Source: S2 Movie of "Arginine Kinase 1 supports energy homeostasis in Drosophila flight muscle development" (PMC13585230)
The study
The authors deplete Argk1, an enzyme that moves phosphate between ATP and arginine, in Drosophila muscle by RNAi and examine how the flight muscles form from larval myoblasts to the adult.

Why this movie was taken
It is the control recording (Mef2-GAL4 driving Luciferase RNAi) for comparison with Argk1 RNAi. An intact live pupa, 48 h after puparium formation, was imaged at 25°C through a small window cut in the pupal case over the dorsal thorax. Dorsal view, anterior to the top. Single panel, white signal on black: rhea-YPet, which labels the muscle attachment sites of the developing indirect flight muscles. Single confocal plane, 20x objective, one frame every 0.4 s; 400 frames, printed clock 00:00 to 02:39 (min:s, consistent with the interval), played at 20 frames per second. No scale bar is visible in the frames supplied. The image is grainy, and no individual structure is labelled.

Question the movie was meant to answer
What movement, if any, do the developing flight muscles of a control pupa show at this stage, and when and where in the field?

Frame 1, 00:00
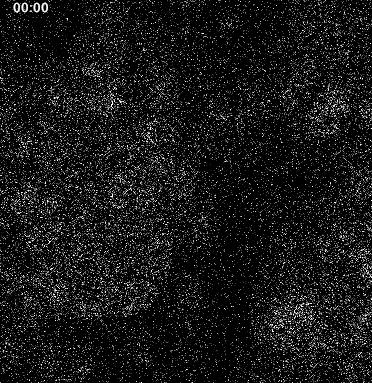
The flight muscles are multinucleate fibres, each anchored at both ends to epidermal tendon cells. Talin, encoded by rhea, links integrins at these ends to actin, so force from the myofibrils reaches the tendon; rhea-YPet therefore reports the attachment sites rather than contraction itself. In earlier work, immature flight-muscle myofibrils had assembled by 48 h and could twitch spontaneously. Such twitches would be expected to pull briefly on the attachment sites, well before the muscles drive wings. Myosin needs ATP for each cycle, and Argk1 can buffer it by exchanging phosphate with arginine. Luciferase RNAi should leave Argk1 intact, so this pupa gives the normal level of movement against which Argk1 depletion can be judged.

For now the muscles give only a starting position. Talin signal forms diffuse patches, including an anterior and a posterior one on one side of a darker lengthwise strip and a broader hazy area on the other. The strip may be the midline and the paired patches opposite fibre ends, but the grain hides fibre outlines, and even the close-up resolves no sharp junction. Some haze could be cytoplasmic talin, out-of-focus signal or autofluorescence. One frame cannot show whether any fibre is contracting; a twitch should appear as a patch that shifts and returns within a few frames.

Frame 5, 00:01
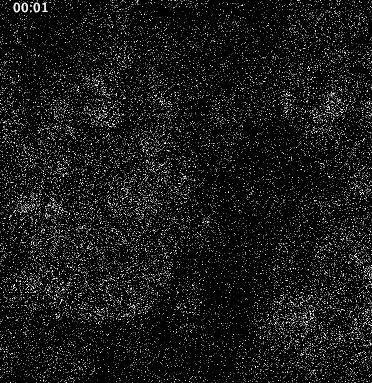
The flight muscles on the hazier side may be starting a small, local pull, though this is not yet a confirmed twitch. For most of the interval the talin patches there change little beyond the grain. In the last 0.4 s, an anterior patch and a more lateral pair of patches both appear slightly farther posterior. The rounded posterior border of the haze and the patches across the dark strip keep roughly their places, which argues against the whole pupa sliding.

A fibre shortening for a fraction of a second could drag its talin-rich end, and attached or neighbouring tissue, in this way. That would fit early myofibrils cycling myosin at random, probably without motor nerve input, but the movie reports displacement only, not its trigger. Passive displacement by haemolymph or other tissue, a slight focal shift, or noise could look the same. A return of these patches within the next few frames would favour a twitch.

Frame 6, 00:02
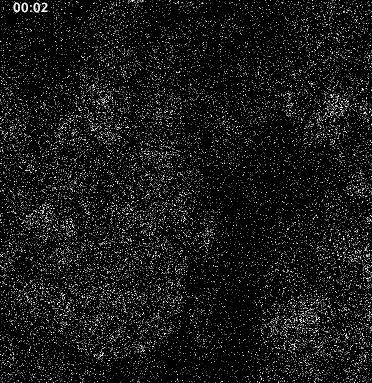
The tissue on the hazier side is now clearly moving, so the slight pull suspected at 00:01 was probably real. The lateral pair of talin patches lies farther posterior and a little closer to the dark strip. The rounded posterior border, which seemed fixed before, has now moved backward too, and by more than the patches ahead of it. Patches across the strip hardly move, which argues against the pupa or stage sliding.

Because the posterior end travels farthest, this side is stretching or being drawn backward, rather than shortening between the visible ends as one contracting fibre would. A muscle outside this focal plane may be pulling on shared tendon epithelium, or haemolymph may be pushing soft tissue backward; some of the border's advance could also be tissue entering the plane. Contraction remains likely but unproven, since talin marks anchors and not myosin activity. The patches have not returned, so this is not yet a completed twitch.

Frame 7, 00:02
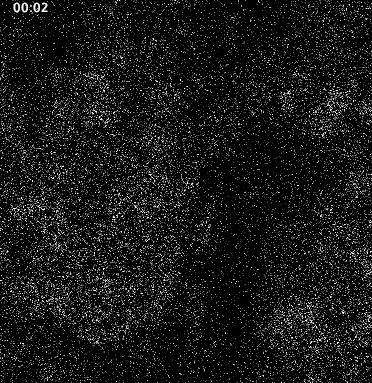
The tissue on the hazier side is now springing back, so the backward pull was a brief, reversible movement and behaves like a twitch. In under a second the rounded posterior border has retreated forward, the lateral pair of talin patches has moved forward and outward, away from the dark strip, and the anterior patches have also moved forward. Patches across the strip barely shift, so the recoil, like the pull, is largely one-sided.

Such a quick reversal argues against focal drift or growth. It would fit a muscle relaxing as calcium is pumped back into its stores and myosin lets go of actin, while stretched tendon epithelium and the fibres attached to it recoil elastically. That mechanism is inferred: talin shows where the anchors go, not which fibre pulled. Because the whole side moves together, a muscle outside this plane or a haemolymph pulse remains possible. The grain also leaves unclear whether the anchors have fully regained their starting positions.

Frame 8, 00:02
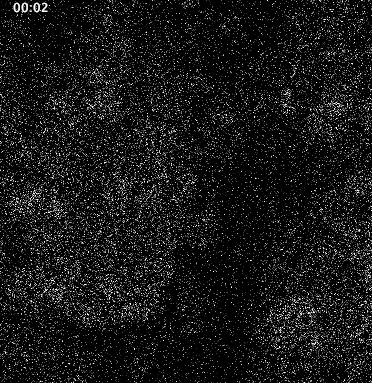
The hazier side is still recoiling, so the return spans at least two frames, not a single snap. The rounded posterior border has moved much farther forward and is now almost back at its starting place, and talin signal has withdrawn from the dark tissue just behind and medial to it. The lateral pair has also moved forward, but over a shorter distance, and the anterior patches, which had already sprung most of the way back, move little more. Talin patches beside the strip and across it stay nearly still, which again argues against the pupa shifting.

The unequal movement suggests soft tissue deforming between firmer anchors, with the border returning later than the tissue ahead of it. Stretched fibres and tendon epithelium may be shortening elastically as a pulling muscle relaxes. The forward movement could equally be active, with a fibre on this side now drawing its posterior end forward, so my earlier reading of pure relaxation was too narrow. If the border settles here, recoil is favoured; if it swings backward again, a second contraction or a haemolymph pulse becomes more likely.

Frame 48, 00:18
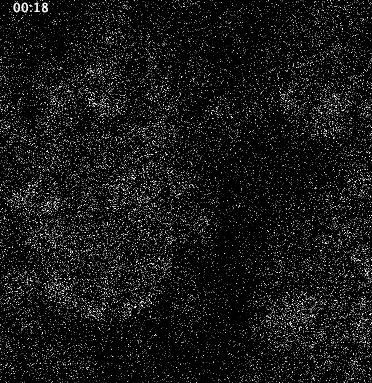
The flight-muscle tissue on the hazier side is pulled backward a second time at about 00:04, only 2.4 seconds after the first pull peaked, and then settles into rest. The rounded posterior border had nearly returned when it swings back again, a little under half as far as before. The anterior and lateral talin patches move backward with it, the lateral pair again slightly toward the dark strip, and talin across the strip stays still. The tissue is nearly back within about a second, and the border then eases slightly forward and holds until 00:18.

A renewed backward swing after an almost complete return is hard to explain as elastic rebound, so the first pull and this one are probably two activations in quick succession. Developing flight muscles in intact pupae are known to make both single and double twitches at 48 h (PMC6005683), and this pair fits a double twitch. The weaker second pull may mean that calcium stores had only partly refilled or that the myofibrils had not fully recovered, though talin reports neither. A haemolymph surge would need to come twice. The quiet that follows suggests an event that ends itself rather than the start of a continuous rhythm.

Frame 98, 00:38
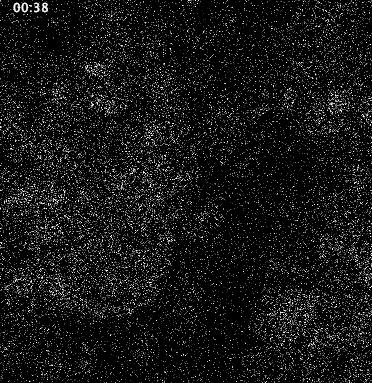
The flight muscles rest throughout these 20 seconds: no pull interrupts them, so the system is mechanically quiet after its pair of pulls. The rounded posterior border, the lateral talin patches and the anterior patches on both sides of the strip stay put to within the grain. The border and lateral patches fade and sharpen from moment to moment without a consistent shift, so this is not evidence that talin is leaving the attachments.

Because the tissue holds still, its form can be read across the whole rest. The rounded border is a narrow, scalloped, brighter rim around a broad, finely grained body, as expected of talin gathered at the end of a large muscle fibre. Several other patches, including the posterior one across the strip, are smooth ovals that look like whole cells, probably fat-body cells lying in the haemolymph rather than attachments. I should therefore not treat every patch as an anchor; some probably ride passively on tissue that moves. The stable positions argue against sustained contraction or slow shortening, and also against a large, continuous haemolymph pulse, which should keep rocking such loose cells. Twitching here is intermittent, probably with calcium too low between events to engage myosin.

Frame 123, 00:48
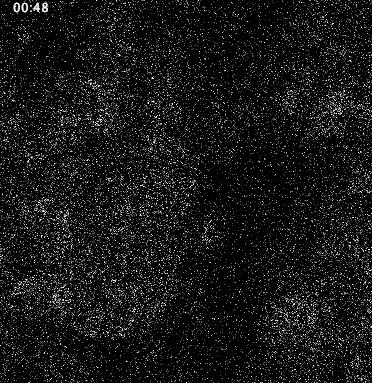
The flight-muscle tissue on the hazier side is being drawn backward again, so the pair of pulls at 00:02 and 00:04 was not a one-off. The talin-marked tissue rests until about 00:48. Then, within a frame or two, the rounded posterior border moves well backward, the lateral pair shifts backward and toward the dark strip, and the anterior patches follow the same path. Across the strip, talin patches move little if at all, which again argues against the whole pupa sliding.

The repeat has nearly the same geometry as the pull at 00:02, suggesting that the same fibre or group of fibres, perhaps outside this plane, contracts and loads the same compliant tissue. The patch beside the strip moves backward by a smaller amount, as it did at 00:02, so the strain reaches toward the midline but weakens on the way. An occasional haemolymph surge could still push tissue along the same path. The tissue was quiet from the end of the first pair until now, so this gap of about 44 seconds is a real rest, though one gap cannot show a rhythm. No recoil is visible yet.

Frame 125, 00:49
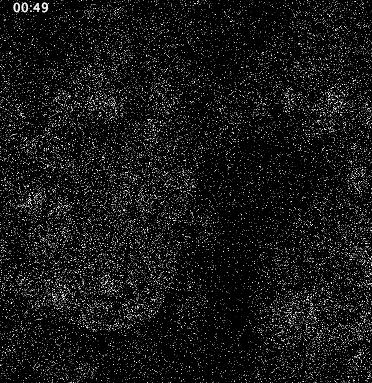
The flight-muscle tissue on the hazier side completes its third pull and springs back, so this event too is a brief, reversible twitch-like movement. The rounded posterior border first travels farther backward, then within one 0.4 s step reverses and ends ahead of where it stood at 00:48. The lateral talin pair moves backward only slightly, then forward and outward, and the anterior patches also end farther forward. Posterior talin across the strip hardly moves, so strain again stays mainly on one side.

Release within a single frame step suggests that the pulling fibre lets go abruptly and stretched tendon epithelium and fibres recoil elastically, probably as calcium falls and myosin detaches. A short haemolymph surge could still produce the same path. The talin patch beside the strip has lost its definition, probably by shifting out of the focal plane, so it cannot confirm strain near the midline. Whether the tissue has fully returned to rest, or will be pulled a second time as it was at 00:04, is not yet clear.

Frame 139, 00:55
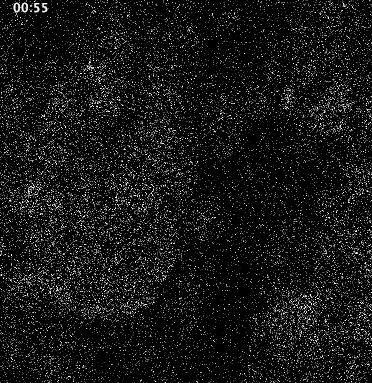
The flight-muscle tissue on the hazier side is pulled backward again 2.4 seconds after the previous pull peaked, so this event is a pair like the first one. The recoil finishes first, with the rounded posterior border nearly back in place by 00:50. By 00:51 the border has swung backward again, about half as far as at 00:49, and the lateral talin pair and the anterior patches have shifted back with it. All are close to rest again by 00:52 and hold until 00:55, while talin across the strip stays still.

A renewed swing after a near-complete return is unlikely to be elastic rebound, since soft, fluid-bathed tissue should damp quickly. The same spacing and the same weaker second pull, as at 00:02 and 00:04, suggest that the double pull is the unit of activity. This matches the double twitches described in control flight muscles at this stage (PMC6005683). The muscle was probably activated twice, with the second contraction smaller because calcium release or the myofibrils had not fully recovered, but talin cannot show which. Haemolymph surges would have to come in similarly graded pairs.

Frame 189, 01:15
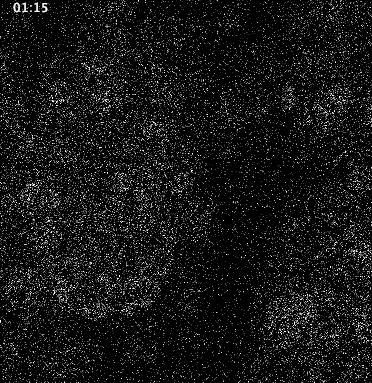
The flight muscles are at rest again after the pair of pulls at 00:49 and 00:51, with no further pull and no lasting displacement across these 20 seconds. The rounded posterior border, the lateral talin pair and the patches across the dark strip keep their places to within the grain, and brighter or fainter moments show no consistent direction.

The fibre end and its attachments therefore seem to hold after repeated loading: the tissue neither creeps backward nor stays shortened, as expected if the integrin-talin links and tendon epithelium bear the strain elastically. Quiet after the pair suggests that whatever triggered it, probably a brief rise in calcium, has died away rather than starting a sustained rhythm. Both pairs so far have ended after two pulls, which points to a limited supply, perhaps of releasable calcium, although a motor command that stops by itself would look the same.

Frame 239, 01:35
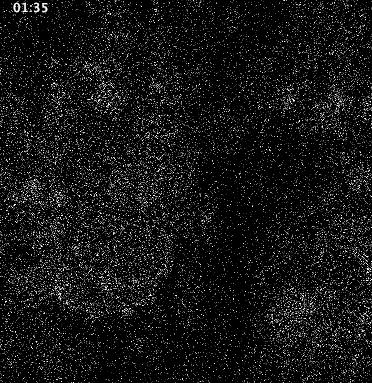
The flight muscles remain at rest, with no new pull or lasting displacement that can be told from the grain. The rounded posterior border, the lateral talin pair and the anterior patches keep their places. The posterior patch across the dark strip looks marginally farther back at about 01:25, but it is diffuse and back in place at once, too little to count as movement on that side.

The unbroken quiet since the second pair now lasts about 43 seconds, close to the earlier rest of about 44 seconds between the first and second pairs. The system therefore spends most of its time under steady resting tension, probably with calcium too low to engage myosin, and is activated only briefly. A quiet fibre need not be short of ATP, so this stillness says nothing about Argk1's buffering. If the second rest ends soon, a slow pacing process would become more likely than random activation.

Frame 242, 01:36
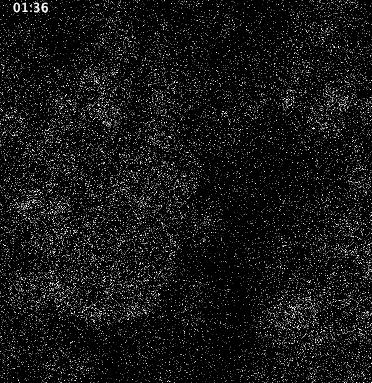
The flight-muscle tissue on the hazier side is probably starting a new backward pull, after about 44 seconds of rest. The talin-marked tissue holds still until the last 0.4 s, when the lateral pair and the main anterior patch both shift clearly backward. The rounded posterior border has moved little so far, and talin patches across the strip barely move, so the pupa is not sliding.

As at 00:01, the anterior and lateral patches lead, before the border joins. They are briefly moving closer to the border, so the tissue between shortens lengthwise. That would fit a fibre on this side contracting and drawing its anterior end backward, an option I set aside too readily at 00:02 when the border was moving farthest. A push from in front, by haemolymph or another muscle, could compress the tissue in the same way. The abrupt start after rest favours sudden activation, probably by a calcium rise. The rest was nearly as long as the one before the second pair, which hints at a slow pacing process, but no return is visible yet.

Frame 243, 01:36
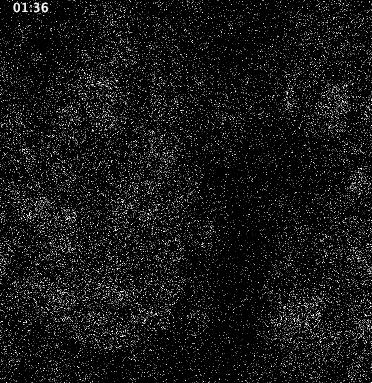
The flight-muscle tissue on the hazier side is now clearly being drawn backward, so the start suspected a frame ago was real: this is the fifth pull, and opens a possible third pair. Within 0.4 s the rounded posterior border moves farthest and becomes more diffuse. The lateral talin pair shifts backward and toward the dark strip, and patches nearer the strip also move back. Across the strip, talin shifts only slightly, so the pull remains largely one-sided.

The border has overtaken the tissue ahead of it, so the region between them now lengthens. This weakens my last suggestion of a fibre in view shortening toward its posterior end. The order, with the anterior and lateral patches first and the border next, matches the first pull, which probably means the same muscle, perhaps outside this plane, loads the same compliant tissue each time. A backward haemolymph surge remains possible, and the diffuse border could partly be tissue entering focus. No recoil is visible yet.

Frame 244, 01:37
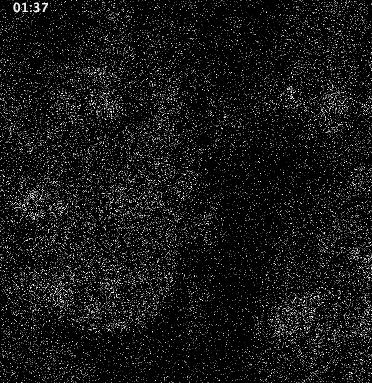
The flight-muscle tissue on the hazier side is recoiling, so the fifth pull is another brief, reversible, twitch-like movement. Only 0.4 s after the backward pull, the rounded posterior border has moved forward and sharpened, and talin signal has withdrawn from the tissue just behind it and on its medial side. The lateral talin pair has moved forward and outward, away from the dark strip, as at 00:02. Across the strip, the posterior patch barely shifts, so the strain remains largely one-sided.

The same path out and back suggests that one muscle or muscle group repeatedly loads the same elastic tendon epithelium and fibres, probably relaxing as calcium falls and myosin detaches. A short haemolymph surge could still do this. A faint talin patch beside the strip also returns forward, weakly supporting strain near the midline. The border's sharpening suggests the pull also moved tissue through the focal plane, so its apparent travel may not be purely lengthwise. Both earlier pulls of this size were followed by a smaller one within about two and a half seconds, so this return may not be the end of the event.

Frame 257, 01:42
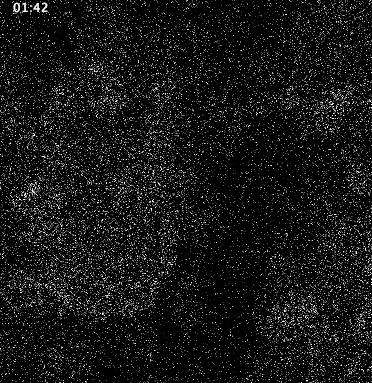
The flight-muscle tissue on the hazier side makes a second, smaller pull at 01:39, so the third event is again a pair. The recoil is complete by about 01:37, and for a little over a second the rounded posterior border rests. It then swings backward about a third as far as at 01:36 and stays there for two frames, with the lateral and anterior patches shifting back alongside it. By 01:40 the tissue has returned, and it holds until 01:42. Talin across the strip stays still.

All three events now share the same plan: a strong pull, a near-complete return, a weaker pull about 2.4 seconds later, then rest. So regular a sequel is unlikely to be chance or elastic ringing, because the tissue comes to rest in between. It more probably reflects a stereotyped double activation of the muscle, with the second contraction weaker because calcium release or the myofibrils have not fully recovered. A paired motor command would look the same here, and talin cannot tell them apart.

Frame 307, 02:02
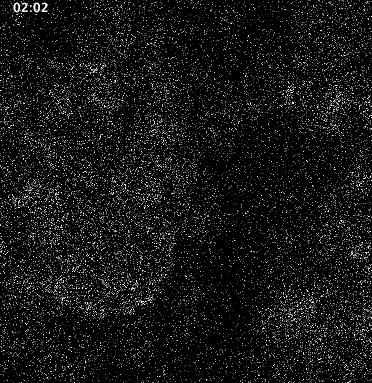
The flight muscles stay at rest after the third pair of pulls, with no new displacement that stands out from the grain. The rounded posterior border, the lateral talin pair and the anterior patches hold their places across these 20 seconds, as do the patches across the dark strip. The medial part of the border looks crisper at the end but has not moved, so this does not suggest talin gathering at the attachments.

Quiet has now lasted about 22 seconds without a break, roughly half of each earlier rest. The fibre end and tendon epithelium return to the same balance of tension after each pair, so the double pull leaves no visible lasting strain. That fits brief activation, probably by short calcium rises, followed by a long recovery. If the recovery sets the pace, no pull should be expected yet, and the present stillness agrees with that, though it would also be expected of chance timing.

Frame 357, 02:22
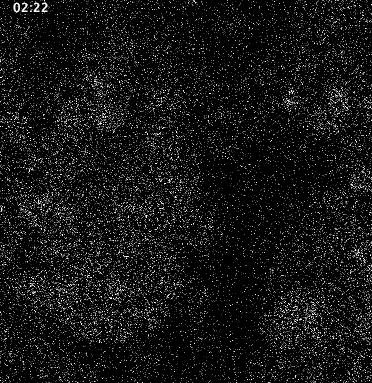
The flight-muscle tissue on the hazier side is drawn backward again, the seventh pull and the opening of a fourth event. The talin-marked tissue holds still until the last moment before 02:22. Then, within about 0.4 s, the rounded posterior border moves farthest and turns diffuse, the lateral talin pair shifts backward and toward the dark strip, and the anterior patches also move back. Talin patches across the strip shift only slightly, so the strain again falls mainly on one side. No recoil is visible yet.

This pull begins about 46 seconds after the strong pull at 01:36, and the earlier strong pulls were about 47 and 48 seconds apart, with no movement between the pairs. Activation therefore recurs at a fairly steady interval. Steady recurrence suggests a slow pacing process, perhaps calcium refilling in the fibre, though a rhythmic motor programme or a periodic haemolymph surge would also fit. Three intervals are too few to separate a true pacemaker from chance regularity.

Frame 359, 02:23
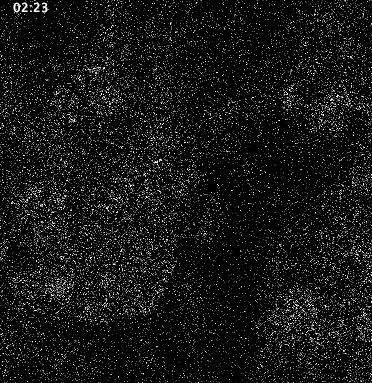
The flight-muscle tissue on the hazier side is recoiling from its seventh pull, so this is another brief, reversible, twitch-like event. The release runs from front to back. In the first 0.4 s the main anterior patch moves forward and the forward lateral patch moves forward and outward, while the rounded posterior border barely shifts. In the next 0.4 s the border springs well forward and its medial edge sharpens. Talin patches across the strip stay nearly in place, so the strain again falls mainly on one side.

The anterior patches also led at 00:01 and 01:36, the two moments when a strong pull was caught just starting, so the driving force probably enters from the front, with the soft posterior tissue following after a short lag. A muscle pulling from behind the border should have moved and released the border first. A relaxing anterior fibre, with elastic tendon epithelium recoiling behind it, would fit, as would a haemolymph surge passing backward. The three earlier strong pulls were each followed by a weaker one within about two and a half seconds, so another may follow here.

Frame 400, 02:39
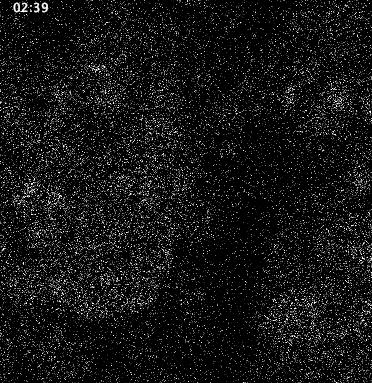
The flight-muscle tissue on the hazier side makes one more, weaker pull at 02:25, completing a fourth pair, and then rests until the recording ends. The rounded posterior border is back in place by about 02:24, swings backward roughly half as far as at 02:22, and returns by 02:26, with the lateral and anterior patches moving with it. This sequel comes about 3 seconds after the strong pull, slightly later than the 2.4 seconds of the earlier pairs. From then on all patches hold their places to within the grain, and those across the strip stay put throughout. The fibre end thus returns to the same balance of tension, as expected of elastic tendon epithelium and fibres.

This control pupa therefore shows eight brief, largely one-sided pulls, grouped into four pairs that recur about every 46 to 48 seconds. In every pair the second pull is the weaker. Only three intervals support the rhythm. Paired, graded pulls match the double twitches known from flight muscle at this stage (PMC6005683), so myosin-driven twitching, probably paced by calcium, is the likely cause, but talin displacement alone cannot exclude periodic haemolymph surges.

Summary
Developing flight-muscle fibres are anchored at both ends to epidermal tendon cells. Talin couples integrins there to actin, so rhea-YPet shows where attachments move, not myosin activity. In this control pupa, tissue on one side of the dark strip (probably the midline) rests most of the time and is briefly drawn backward eight times, in four pairs: at about 00:02 and 00:04, 00:49 and 00:51, 01:36 and 01:39, 02:22 and 02:25. The second pull of each pair is a third to a half the size of the first and follows it by 2.4 seconds, or about 3 seconds in the last pair. In each pull the rounded posterior border, probably the talin-rich end of a large fibre, moves farthest, and the lateral and anterior patches shift backward with it. Tissue springs back within about one to two seconds and returns to nearly the same place, as elastic tendon epithelium and fibres would. The opposite side barely moves, so the pupa is not sliding. Spontaneous twitching, driven by myosin using ATP after a brief calcium rise, is the likely cause: flight muscles in intact pupae twitch most at 48 h, in single and double twitches (PMC6005683). Neither calcium nor contraction is seen directly, and a haemolymph surge or a muscle outside the plane could also displace this tissue.

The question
The control shows brief, reversible, backward pulls in pairs, with the strong pulls 46 to 48 seconds apart and unbroken rests of about 42 to 45 seconds between pairs. The movement lies on the hazier side, strongest at its posterior border and clear in the lateral and anterior patches; the opposite side shifts by only about a tenth as much during the strong pulls. The best evidence is the border's eight excursions, each far above its resting scatter and mirrored in the lateral and anterior patches, with no comparable event in between. The companion Argk1 RNAi recording, equally long, shows slow drift at its talin-rich borders but no such abrupt pull. The movie does not identify the moving muscle or prove that it contracts. Several patches look like whole cells, probably fat-body cells carried along, rather than attachments. One pupa per condition cannot define the control range or Argk1's effect.

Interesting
1. Every event is a double pull, and the second is always weaker. Calcium stores may refill only partly within a few seconds and fully over the long rest, which would explain both the weaker sequel and the pacing; a paired motor command is the alternative. Confidence in the pairing is high for this pupa, in its cause low. Muscle GCaMP, with motor neurons silenced, would test it.

2. Movement is largely one-sided. One side may be activated independently, or the focal plane may simply cut the two sides at different depths. Confidence in the asymmetry is high here, in its cause low. Fast volumetric imaging of both sides in several pupae would separate these.

3. The anterior tissue leads and the posterior border lags, both when a strong pull is caught starting (00:01, 01:36) and in the recoil (02:22–02:23), yet the border travels farthest and returns without backward creep. Force may enter from the front and stretch soft tissue behind. Confidence is moderate for the order, low for the mechanics, because the image may be scanned line by line and tissue may cross the focal plane. Tracking a membrane marker in three dimensions, then cutting selected attachments by laser, would test this.

